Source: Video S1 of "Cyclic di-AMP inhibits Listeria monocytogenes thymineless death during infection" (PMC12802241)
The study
The authors study how the bacterium Listeria monocytogenes responds when it cannot make or obtain thymidine, which it needs for DNA synthesis, and test whether the second messenger cyclic di-AMP (c-di-AMP) plays a part, in broth, in cultured host cells and in mice.

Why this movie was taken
It belongs to the in vitro thymidine starvation experiments. It shows the ΔthyA strain, which lacks thymidylate synthase and depends on external thymidine; a companion movie shows ΔthyA overexpressing the c-di-AMP phosphodiesterase PdeA. Washed mid-exponential bacteria were placed on a pad of 1% agarose in LB without added thymidine, under a sealed coverslip, and viewed with a 100× oil objective. Single panel: composite of phase contrast (bacteria appear as dark rods) and red fluorescence from propidium iodide, a dye that enters only cells with a compromised envelope. The whole field has a reddish tint. The printed clock reads 3 h in the first usable frame and 11 h in the last; the exact frame interval and the scale are not given.

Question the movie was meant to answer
Do ΔthyA cells take up propidium iodide during thymidine starvation, and if so, when and how many?

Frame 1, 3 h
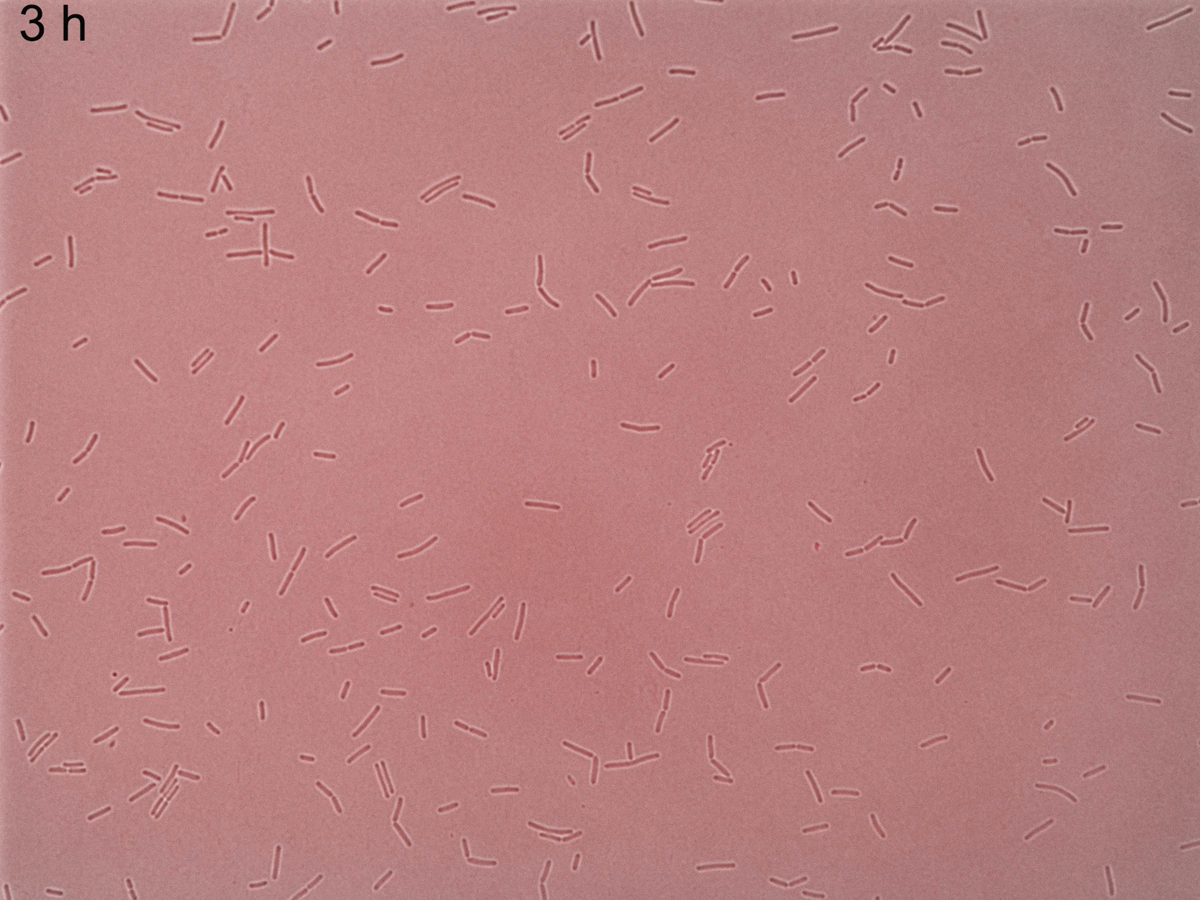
These rods are *Listeria monocytogenes* lacking thymidylate synthase (ThyA), the enzyme that methylates dUMP to dTMP. Without it, the cell must salvage thymidine from outside to make the dTTP needed for DNA replication. The pad has no added thymidine, though LB may carry traces, so replication should falter while RNA, protein and wall synthesis can continue. In other bacteria this imbalance leads to thymineless death. Listeria also has a thick peptidoglycan wall holding in high turgor, and c-di-AMP is known to restrain potassium and osmolyte uptake and to affect wall integrity, which is why the study links it to starvation. Propidium iodide tests the envelope: it is kept out by an intact membrane, and binds nucleic acids and fluoresces once that barrier fails.

At 3 h the population looks structurally intact. Nearly all cells are phase-dark, so they retain dense cytoplasm, and none of the rods stands out clearly with dye above the tinted background; one tiny bright speck lacks a rod shape and may be debris. Many cells lie in end-to-end or bent pairs and short chains, as expected after recent divisions. Lengths vary from short rods to several-fold longer ones, perhaps early elongation with delayed division, but without an earlier frame that remains a guess.

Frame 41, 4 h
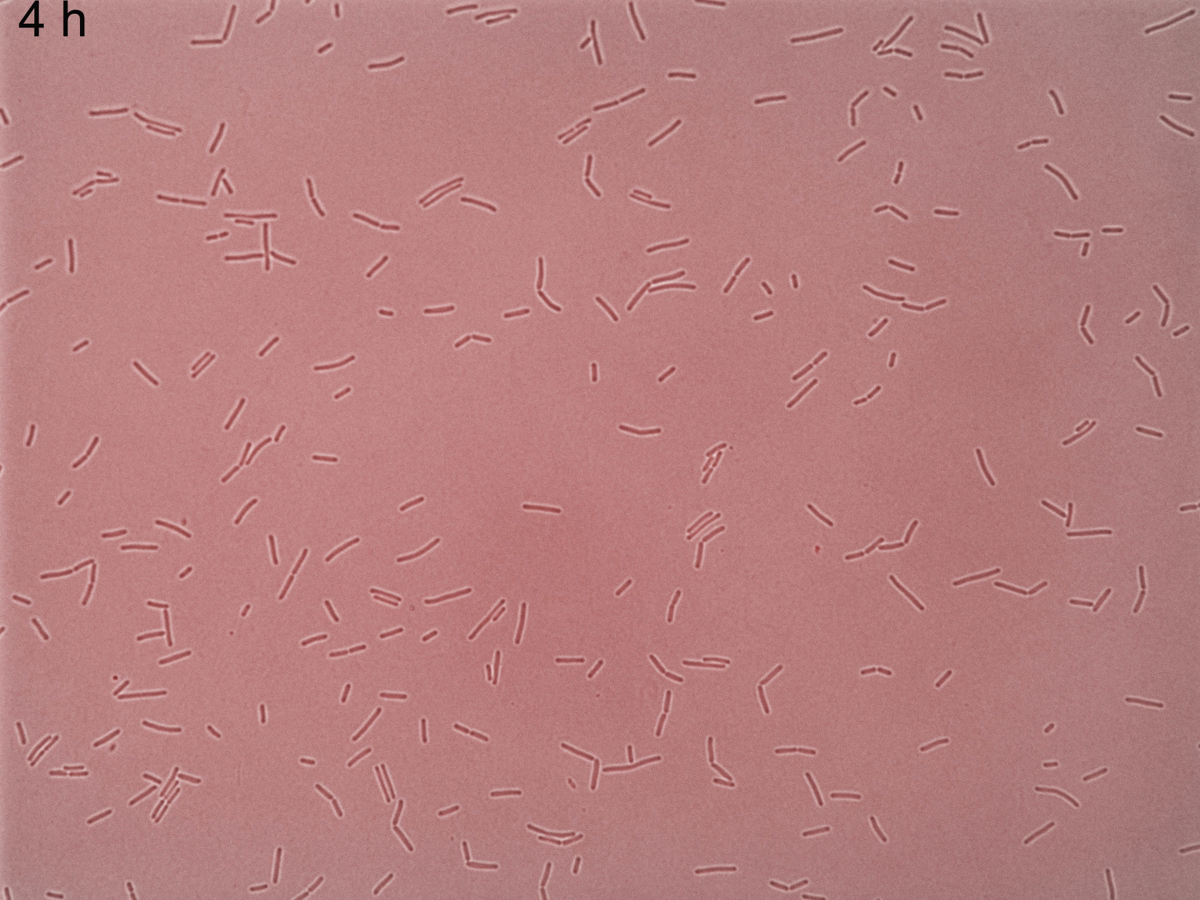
The starved cells are still adding a little length but not visibly multiplying. Over this hour the same rods keep their places, and several longer ones appear slightly extended, by roughly a tenth at most, while many short rods barely change. A small focus shift sharpens the cell edges, so the exact gain is uncertain. No clear new separation adds cells to the existing pairs and chains. Well-fed *Listeria* would be expected to grow much more in an hour, so biomass production is probably slowing too, although residual wall synthesis could explain the slight extension. The modest gain fits delayed division with continued elongation but does not prove it; cooling, low oxygen or poor nutrition under the sealed coverslip could also slow growth.

The envelope still holds: the rods stay phase-dark, and none has become clearly propidium iodide-positive. The bright speck persists without a rod shape. If replication is already failing, it has not yet led to detectable membrane failure.

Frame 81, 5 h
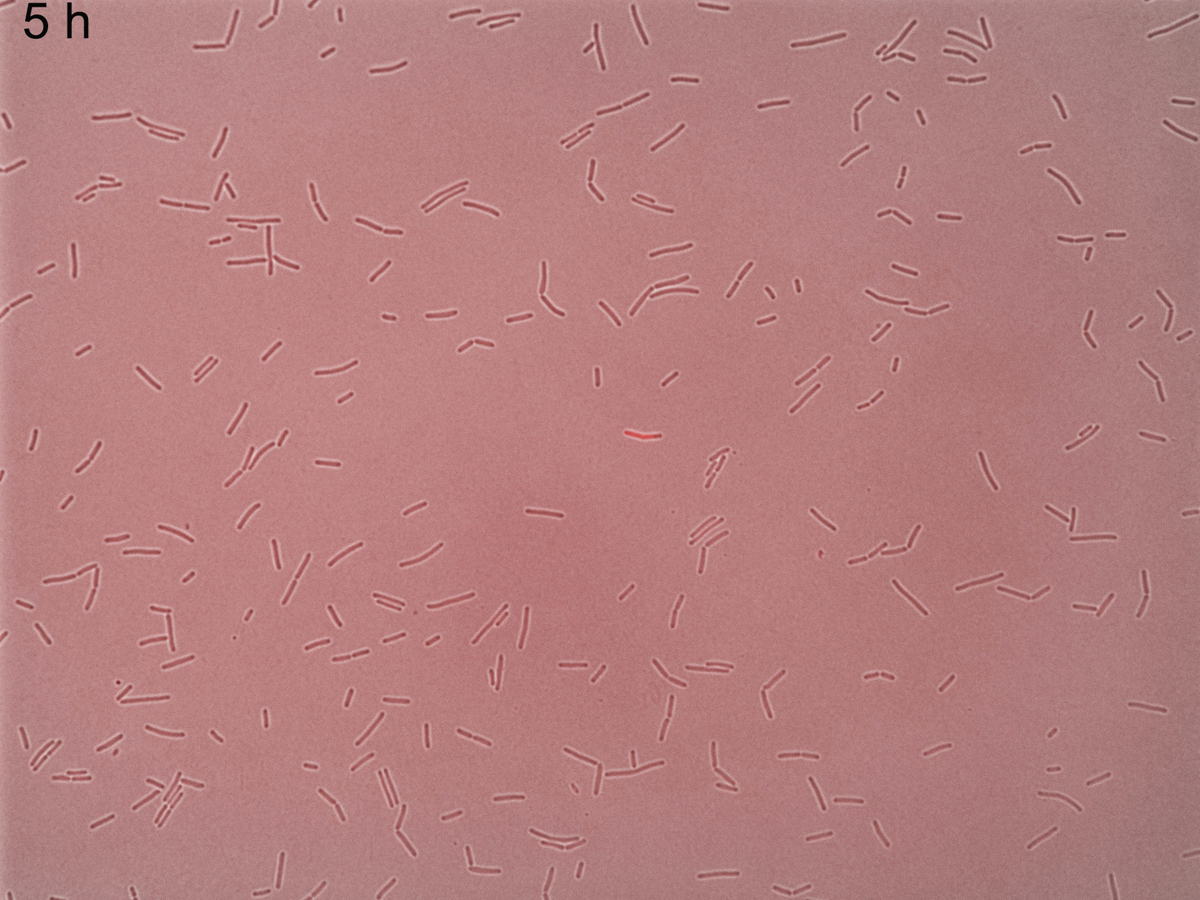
The first starved cell has lost its envelope barrier. One long, slightly bent rod, possibly two daughters still joined, was phase-dark and unstained at 4 h and is propidium iodide-positive by 5 h; the movie gives one view per hour, so how fast it failed within the hour is unknown. Dye has entered along most of its length, though one end stays darker, so permeabilization or staining may be uneven, or joined daughters may differ. Having still lengthened before 4 h, the rod is now about 11% shorter and has lost some phase density, as expected if turgor collapsed and cytoplasm leaked out, stretched wall recoiling as pressure fell. It has not disintegrated, so the wall still holds the rod's shape.

This is one rod among more than two hundred. The others remain dark and unstained, so membrane failure is not synchronous. They have not wholly stopped growing: the longer rods gained about another 2%, against about 7% in the hour before, with no clear new divisions, so wall extension is fading rather than switching off. Thymidine starvation, perhaps through wall or osmotic stress, is a plausible cause, but a single event could equally be background death, which a thymidine-fed control would reveal.

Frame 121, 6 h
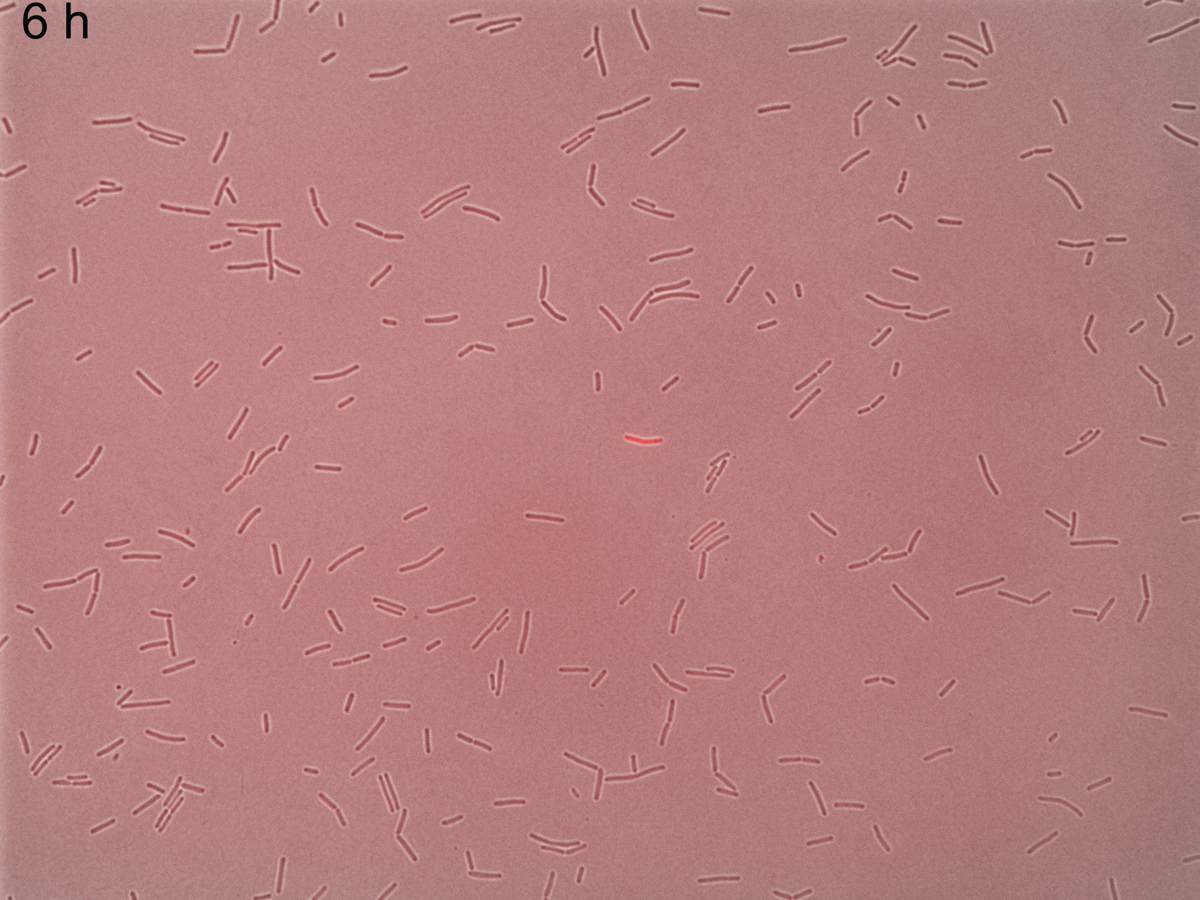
The one compromised cell goes on taking up propidium iodide, and no other cell has clearly joined it. Its signal is about half as strong again and now reaches the end that was darker at 5 h, although that end is still somewhat dimmer than the rest. The filling weakens the idea of one half remaining sealed: dye was probably still entering and binding nucleic acid, although a joined daughter failing slightly later would look the same. The rod keeps its length and outline after the earlier shortening, so any turgor loss was probably largely complete by 5 h. Its wall remains intact enough to hold its shape, and enough nucleic acid stays inside to bind dye: a permeabilized cell rather than one that has burst apart.

The other rods remain phase-dark with no clear divisions. Their elongation has dwindled to about 1% over the hour, with only a few long rods still extending appreciably. Growth is thus tapering off over hours while envelopes hold, so its slowing does not quickly breach the membrane. Whether these cells are still viable cannot be told from dye exclusion.

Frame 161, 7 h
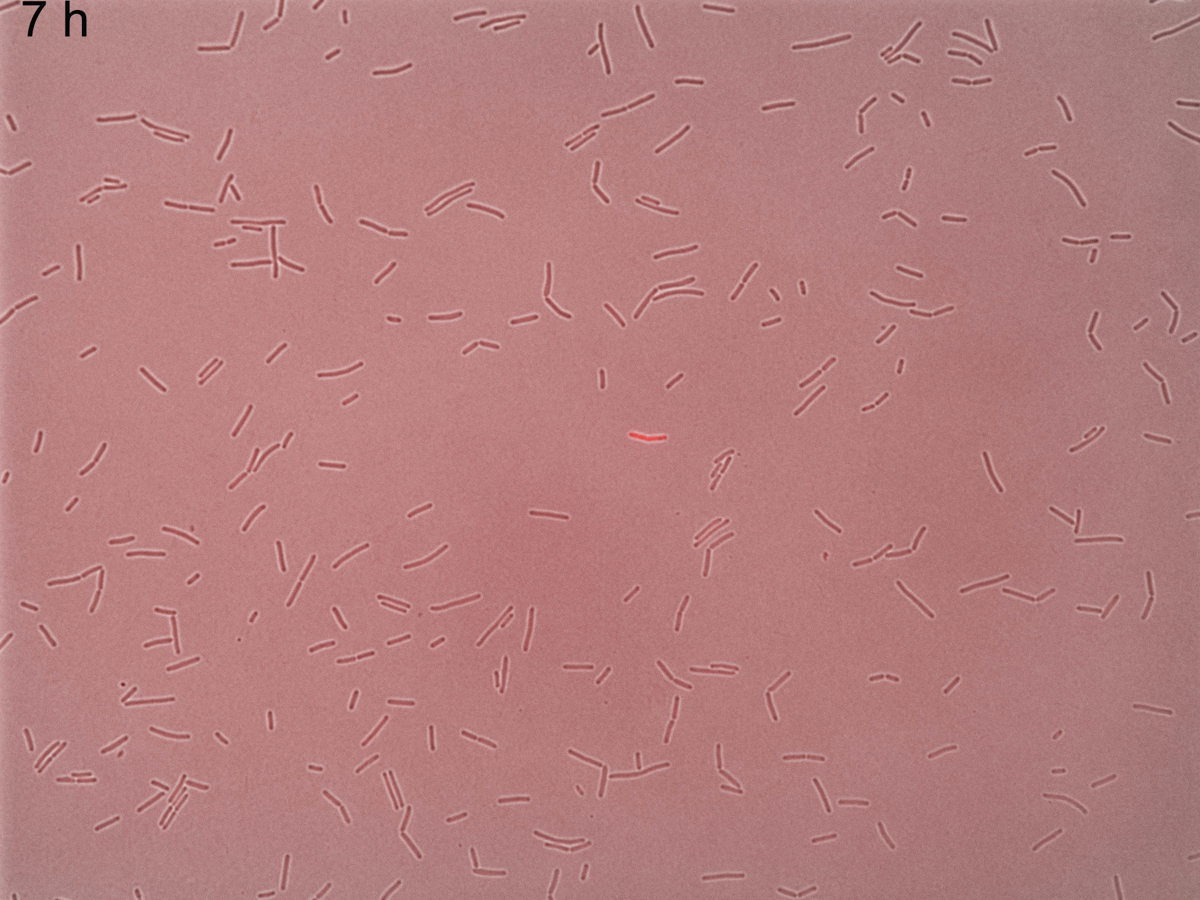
Several starved rods contract before any clear dye has entered them. The most obvious is a long rod that had lengthened until 6 h and is about a tenth shorter at 7 h; another rod elsewhere has shortened by about 8%, and at least two more, one of them in a cluster, by about 5 or 6%. Their neighbours keep their lengths, so a focus change does not explain it. A walled cell should shrink this way if it loses turgor and its stretched wall recoils, perhaps through leakage of ions and water too slight to admit much propidium iodide. The longest of them has at most a faint tint, so contraction may mark an early stage of envelope failure, although osmotic water loss without a membrane lesion would look similar.

No second rod has become clearly propidium iodide-positive, and the neighbours of the first failed cell still exclude dye. That cell keeps its bent outline, and its signal has levelled off, as expected once dye binding approaches saturation; nucleic acid is still retained. Most other rods stay phase-dark and have almost stopped elongating, with less than 1% gained over the hour and no clear new divisions.

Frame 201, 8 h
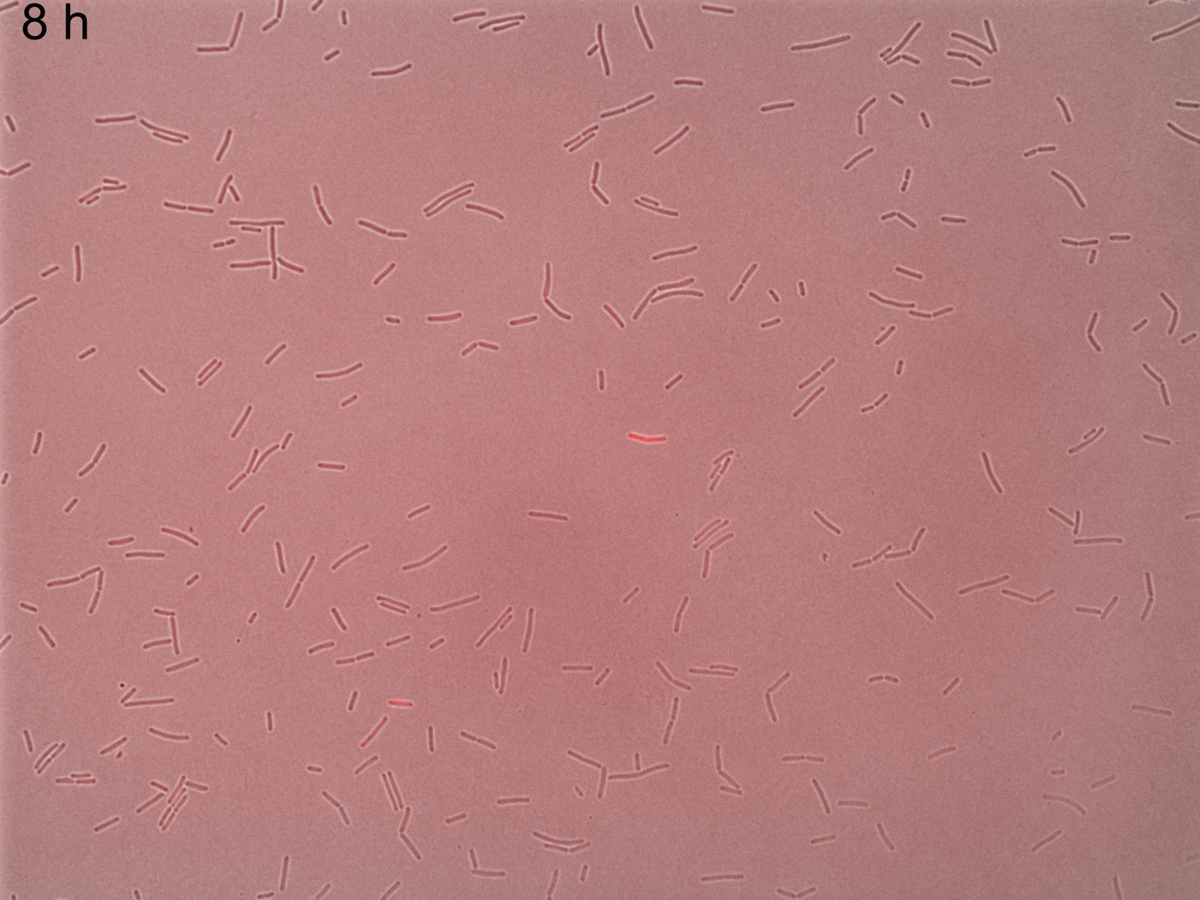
A second starved cell has now lost its membrane barrier, three hours after the first became positive. This average-length rod was phase-dark, unstained and full-length at 7 h and is propidium iodide-positive along its whole length at 8 h. It is also about 12% shorter and less phase-dense, repeating the first cell's pattern of probable turgor loss and wall recoil without loss of rod shape. The repeat makes a shared route to permeabilization more plausible.

The new failure lies far from the first positive cell, so damage spreading from that cell is unlikely. The longer rod beside it, which had already contracted by 7 h, now shows a faint tint along its length: turgor seems to have fallen first, with dye following slowly. Another rod that shrank over that hour is similarly slightly tinted, and one more, elsewhere, has newly shortened by about 9% while still excluding dye. The first cell remains stained and rod-shaped, so nucleic acid is still retained.

The remaining rods have stopped elongating and do not visibly divide, and nearly all still exclude dye. Two clear failures among more than two hundred suggest that arrested cells differ in how long their envelopes last, but are too few to show an accelerating rate or separate starvation from background death.

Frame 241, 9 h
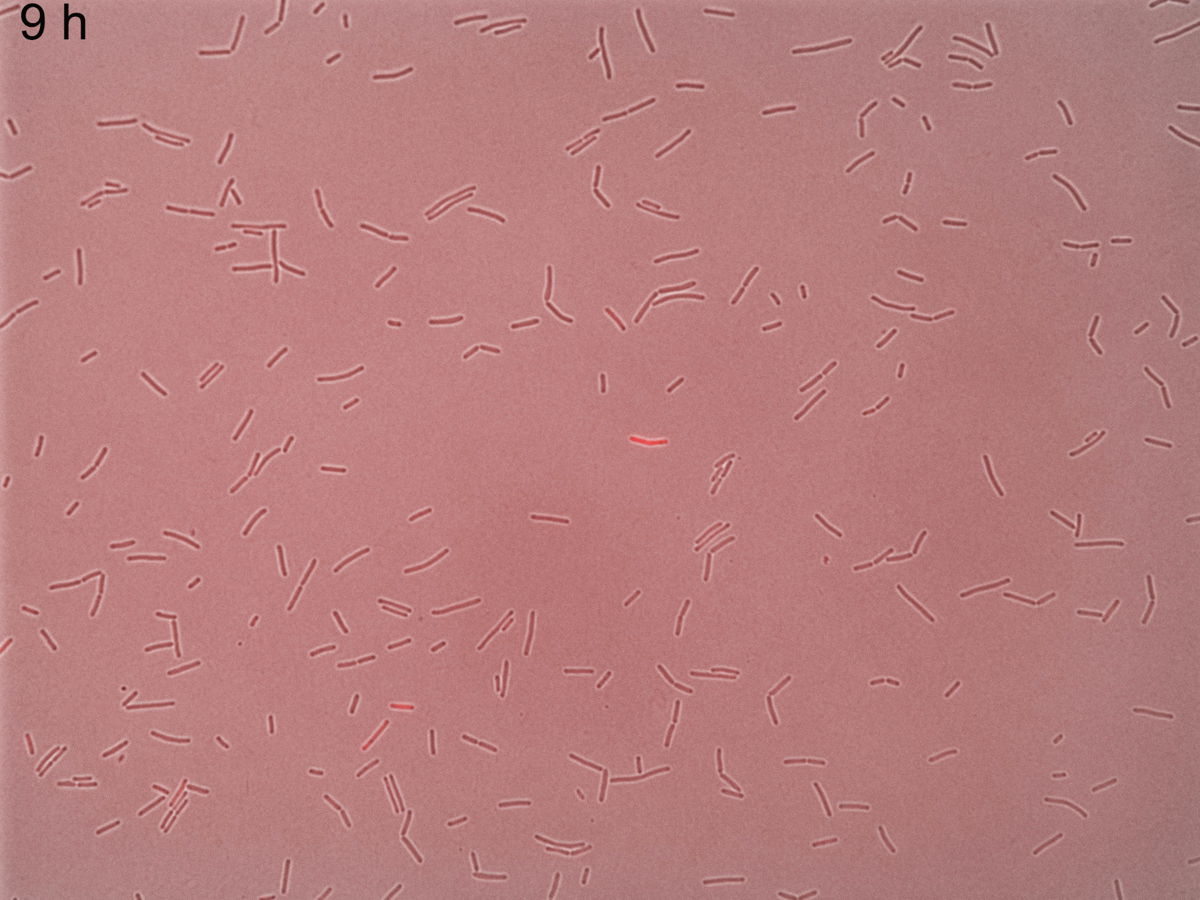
Dye is now entering several of the arrested cells, slowly and partially. The longer rod beside the second failed cell, faintly tinted at 8 h, is about twice as bright at 9 h, though still dimmer than the first failed cell. It contracted by about a tenth between 6 and 7 h and has held that length since, so its turgor probably fell at least an hour before much dye entered. A small membrane lesion that lets ions and water out before it passes propidium iodide would explain this order, though low nucleic acid content could also keep staining weak.

One rod in a cluster and a few others, including two near the edge of the field, have also become weakly positive. The one in the cluster and another of these rods had shortened between 6 and 7 h too, which repeats the sequence of contraction, then slow dye entry. Sharper focus at 9 h raises contrast in every rod, but these stand out from their equally sharp neighbours.

The two strongly permeabilized cells keep their rod shape and stain, so their walls still retain nucleic acid. Almost all other cells remain phase-dark and undivided, with no further elongation. Six hours into the recording, arrest is nearly universal while membrane failure involves only about six or seven rods, so thymidine starvation here looks mainly growth-arresting rather than rapidly lytic, although dye exclusion does not show that cells can recover.

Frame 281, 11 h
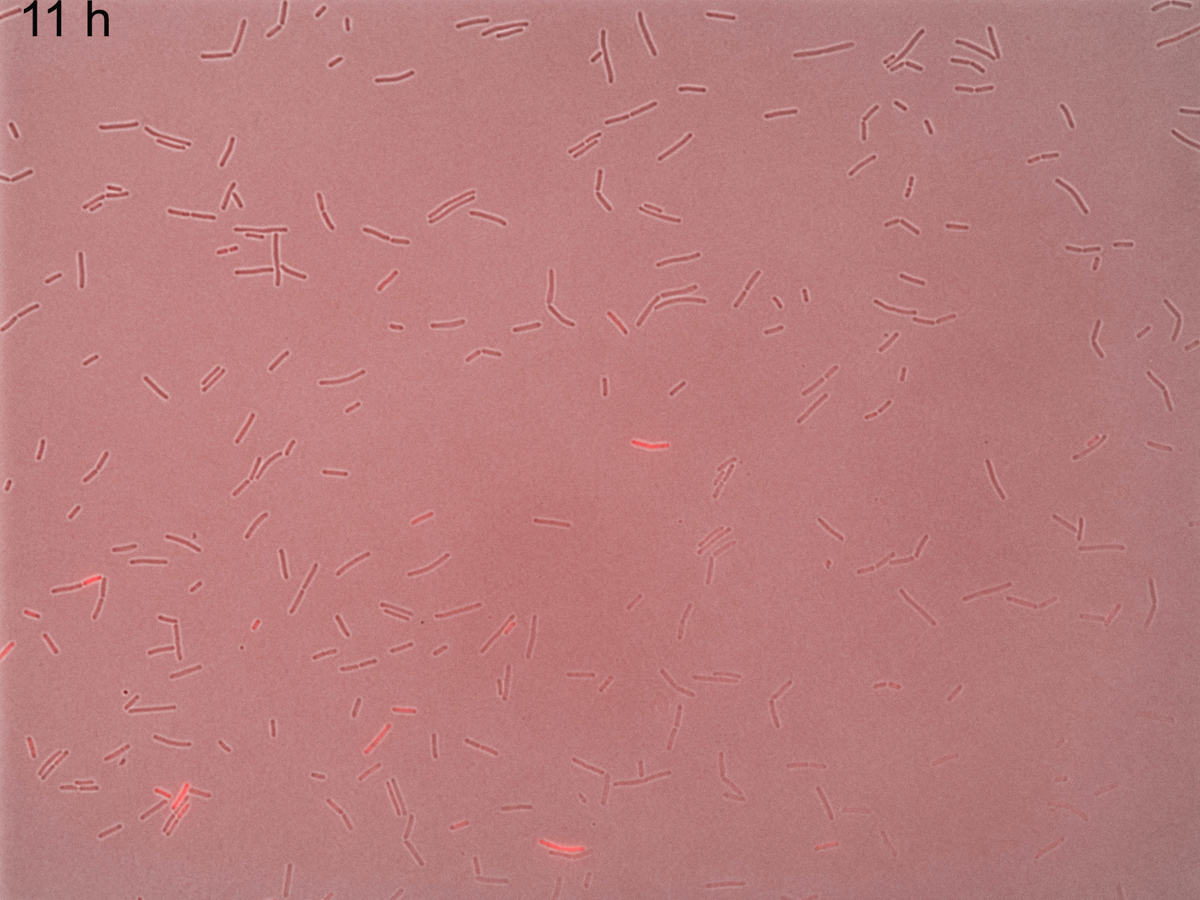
Envelope failure is now reaching many more of the arrested cells, though still a small minority. At least a dozen further rods have become propidium iodide-positive since 9 h, bringing the total to about twenty, or somewhat under a tenth of the field. They include a long curved rod beside an unstained neighbour, several short cells and two more rods in the cluster. The weakly stained rods of 9 h are mostly brighter: the one in the cluster is now among the strongest, and the longer rod beside the second failure has strengthened again, which supports slow membrane leakage. The long curved rod took a faster course, from unstained to one of the strongest signals, with about a tenth of its length lost.

In one chain, a single segment stains strongly while its joined neighbours stay dark, so a complete septum probably separates their cytoplasms and each cell fails on its own. The positive cells keep their rod shape, and no growth or division is evident. Delayed, uneven failure fits accumulating starvation damage, but general ageing on the sealed pad could do the same. The clock jumps from 9 to 11 h, so the rise cannot be timed precisely, and poor focus toward one corner limits counting there.

